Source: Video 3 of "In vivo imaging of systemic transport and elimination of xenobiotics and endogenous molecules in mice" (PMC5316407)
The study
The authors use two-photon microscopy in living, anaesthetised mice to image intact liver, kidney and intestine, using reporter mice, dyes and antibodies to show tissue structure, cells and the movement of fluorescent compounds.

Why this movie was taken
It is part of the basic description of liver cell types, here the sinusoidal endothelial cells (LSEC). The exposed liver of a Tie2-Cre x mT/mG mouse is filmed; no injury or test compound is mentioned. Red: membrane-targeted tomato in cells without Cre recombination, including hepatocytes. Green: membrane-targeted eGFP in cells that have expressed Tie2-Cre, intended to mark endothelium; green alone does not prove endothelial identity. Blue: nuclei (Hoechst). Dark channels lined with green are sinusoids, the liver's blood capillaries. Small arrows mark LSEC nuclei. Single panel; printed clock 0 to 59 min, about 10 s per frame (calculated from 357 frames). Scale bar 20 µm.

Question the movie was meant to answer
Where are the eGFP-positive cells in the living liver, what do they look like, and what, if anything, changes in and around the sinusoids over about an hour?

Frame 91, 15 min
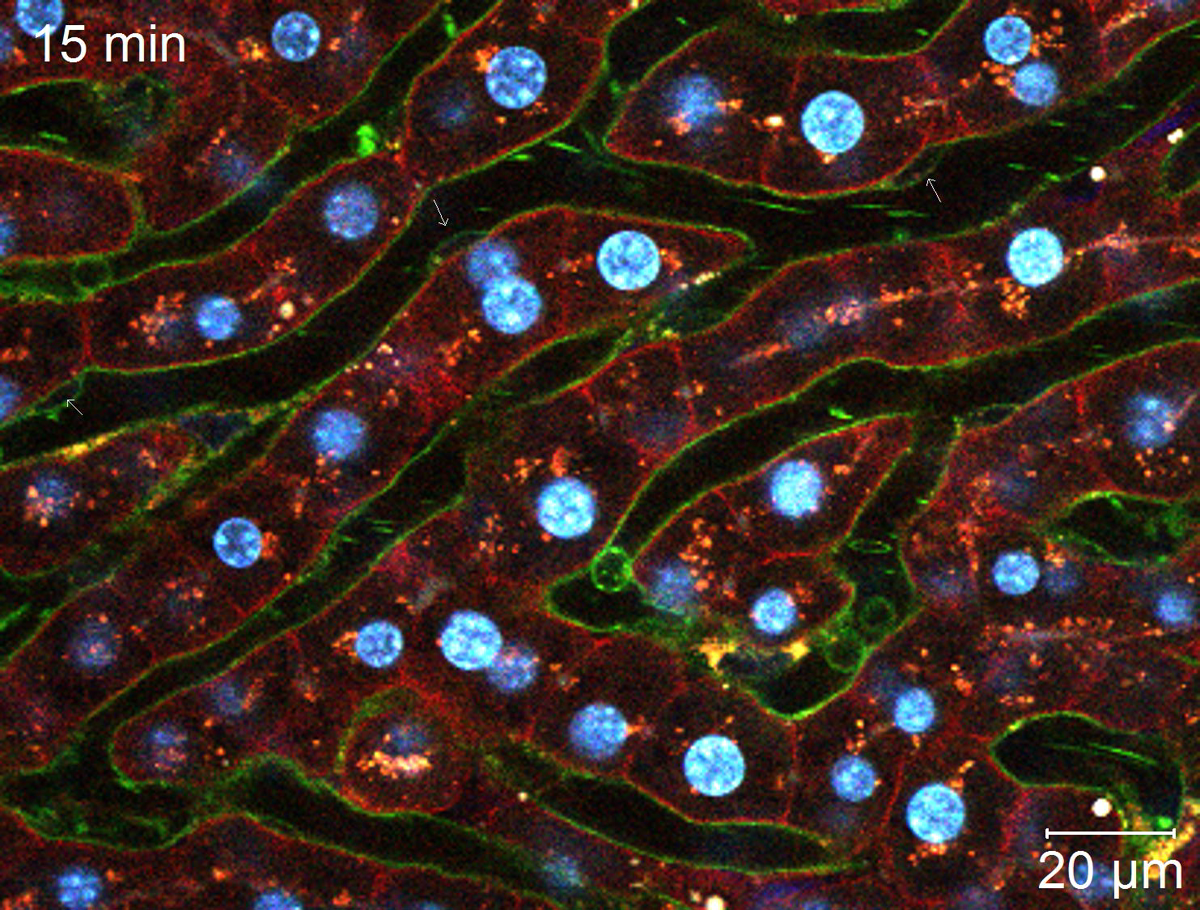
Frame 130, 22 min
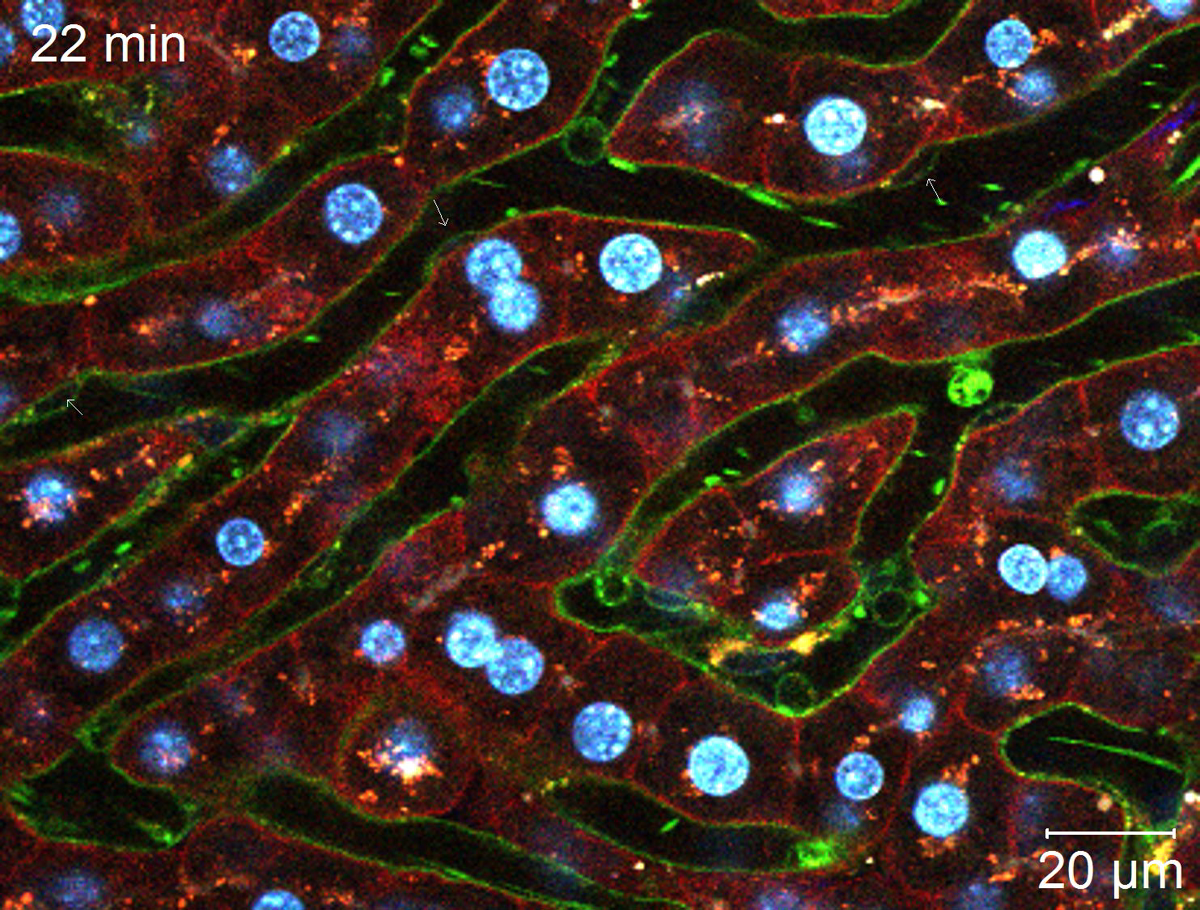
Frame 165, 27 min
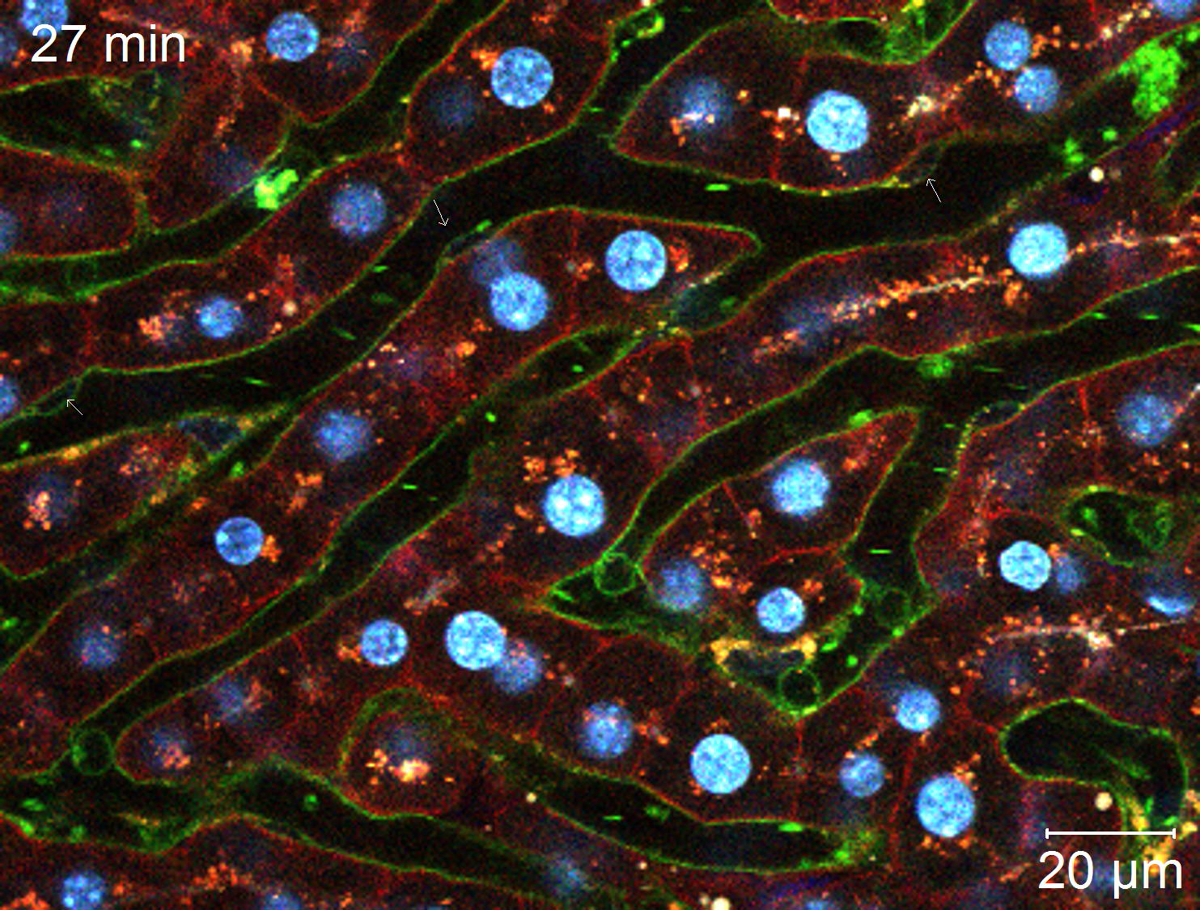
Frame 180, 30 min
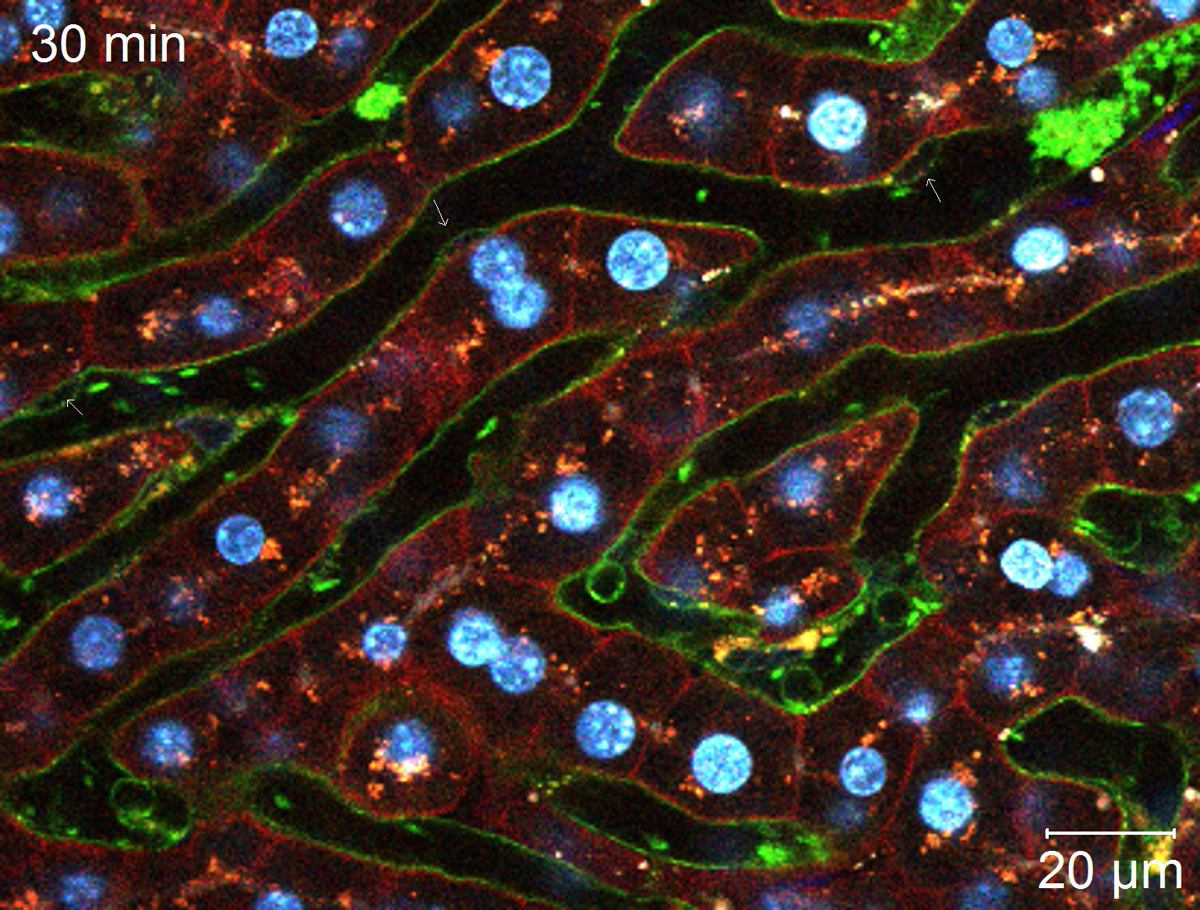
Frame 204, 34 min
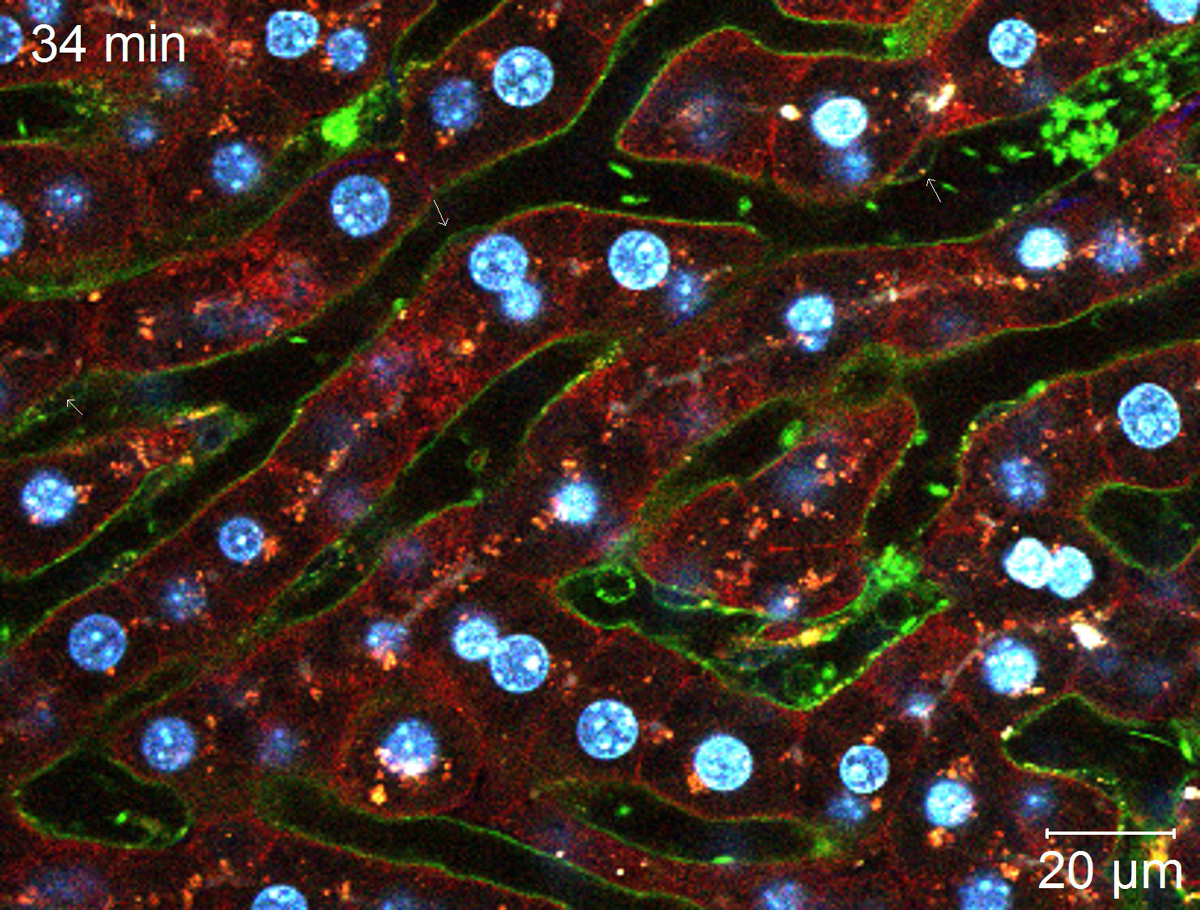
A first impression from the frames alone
Several canaliculus-like lines brighten, not only the one in the injured patch. Seen: a line in the mid-upper plate goes from scattered granules to a continuous bright line over roughly frames 72-255; others appear in the upper-left corner (about frame 224 on) and beside the binucleate cell (about frame 234 on). All look bright in several channels. This weakens my summary's claim of a purely local change. Established: hepatocytes move lysosomes to the canalicular side, and Hoechst is a substrate of some efflux transporters. Inference: broad-spectrum pigment or lysosomal contents may be collecting along or in canaliculi, as in impaired bile flow or photo-oxidation; Hoechst alone should not be bright in all channels.

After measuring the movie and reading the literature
Bile channels turn white during repeated laser scanning
In one hour-long film of one living mouse liver, five short stretches of bile canaliculus turned white in all three colour channels one after another, most likely, though untested, because the imaging laser was slowly damaging the tissue.

What cannot be settled comes first: the film has no unscanned field, no graded laser power, no spectra and no canalicular marker, so the cause of what follows is inferred.

Hepatocytes secrete bile into narrow channels, the canaliculi, and keep many lysosomes beside them. In this one-hour film of one mouse the first reader saw several such lines become bright. That is correct, with corrections. An automatic search for new objects bright in all three channels, outside nuclei and absent early, found exactly five in the field: the reader's four sites and one more at (939,102). The lines are already visible as thin grey threads in the first frames; what changes is brightness, with half-rises at frames 128, 175, 206, 235 and 243. The mid-plate line whitens from about frame 160; before that, orange granules gather around it. Two other stretches stayed below white, although both rose late; how many canaliculi the field holds could not be counted. Gain and lateral drift do not explain the change. The reader's point that it is not confined to the right-hand patch stands.

A signal in all three detectors is not Hoechst alone, and Video 6, with labelled nuclei, has little blue in dextran-filled canaliculi. Bile stasis is less likely but not excluded: whitening widens from fixed points, yet the paper's own tracers also appear as short bright pieces.

The best fit is cumulative damage by the imaging laser. Repeated two-photon scanning of other tissues creates broadband spots called white hyper-fluorescence, ascribed to lipofuscin-like oxidation products. Here red rises first at four of five sites and blue last at four of five. In four of five line-nucleus pairs the line brightens before the nucleus; in the fifth the binucleate cell's nucleus comes first, and the nucleus by the mid-plate line hardly differs from controls. Over 21 nuclei, distance from a line does not predict brightening. In Video 13, deliberately burned tissue whitens inside the circle but, over 120 minutes of scanning, almost nowhere outside it. That shows the kind of signal, not that this film's dose was enough, and local injury or platelet clotting may have come first.

None of the four other liver movies opened shows white canaliculi; two are too short to count against it. The paper does not mention the lines, no figure shows this film, and it describes the method as minimally phototoxic. The phenomenon is known; what is left as new is its place along bile canaliculi, in one field. It is mainly a warning that canalicular tracer signals in long recordings might be contaminated.

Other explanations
1. Local injury first (ischaemia, handling, platelet clots), retained or leaked pigment second, about 18%. For: platelet aggregates and bright nuclei lie in the same right and upper parts; one nucleus precedes its line. Against: three of five sites lie outside the right-hand patch; in 4 of 5 pairs the line comes first. May coexist with photodamage. Cause and order with the platelet aggregates were not tested.
2. Impaired bile flow, with broad-spectrum pigment or lysosomal contents collecting in the lumen, about 12%. For: follows pre-existing lines with granules beside them; the paper's own tracers fill short bright canalicular pieces in one plane (Fig. 4), so short pieces alone do not exclude it. Against: fixed widening foci, and one canaliculus loses its grey signal. Lumen and wall cannot be separated.
3. Hoechst export, under 3%. In Video 6 nuclei read 178 in blue, dextran-filled canaliculi 43. Blue rises early only at upper-left.
4. Focus drift or display scaling alone, about 2% (see details).
5. Ordinary lysosome movement: in Video 1 red granule area rises 2.9 to 3.9% in 14 min; explains granules gathering, not white in all channels.

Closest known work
Nearest: PMC12407279 (opened): 'white hyper-fluorescence', broadband, localised, rising in time-lapse nonlinear imaging, ascribed to phototoxicity and lipofuscin-like products; cultured cells, ex vivo kidney, chicken breast. Same: all-channel, focal, progressive. Differs: label-free; no liver or canaliculi in the passages read.
PMC4208781 (opened): endogenous two-photon fluorescence rises with scan number in living mouse brain, cells, sections. Differs: brain, nucleus did not brighten (nuclei here carry Hoechst).
PMC10939229 (opened): general support only.
PMC5341010 (not opened, abstract opening only): commentary on the source paper.
Left as new: only the place, five stretches along bile canaliculi in living liver. No such case found in eight searches of open titles and abstracts.

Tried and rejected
- Focus, drift, display scaling, spliced frames as the sole cause.
- Global equal brightening: two measured stretches stay below white, though both rise somewhat.
- Hoechst export.
- Distance from white line against nuclear brightening, 21 nuclei: not significant; line positions placed by hand.
- Automatic count of early canaliculi: failed, missed known ones, no denominator.
- Box (1000,220) was a nucleus, discarded; box (930,60), meant as a control, proved a fifth site.
- Orange granule area away from the right side: 1.1 to 1.6%, no clean trend. Video 4 orange area fell, 0.98 to 0.82%.
- MOESM14 proved to be intestine.

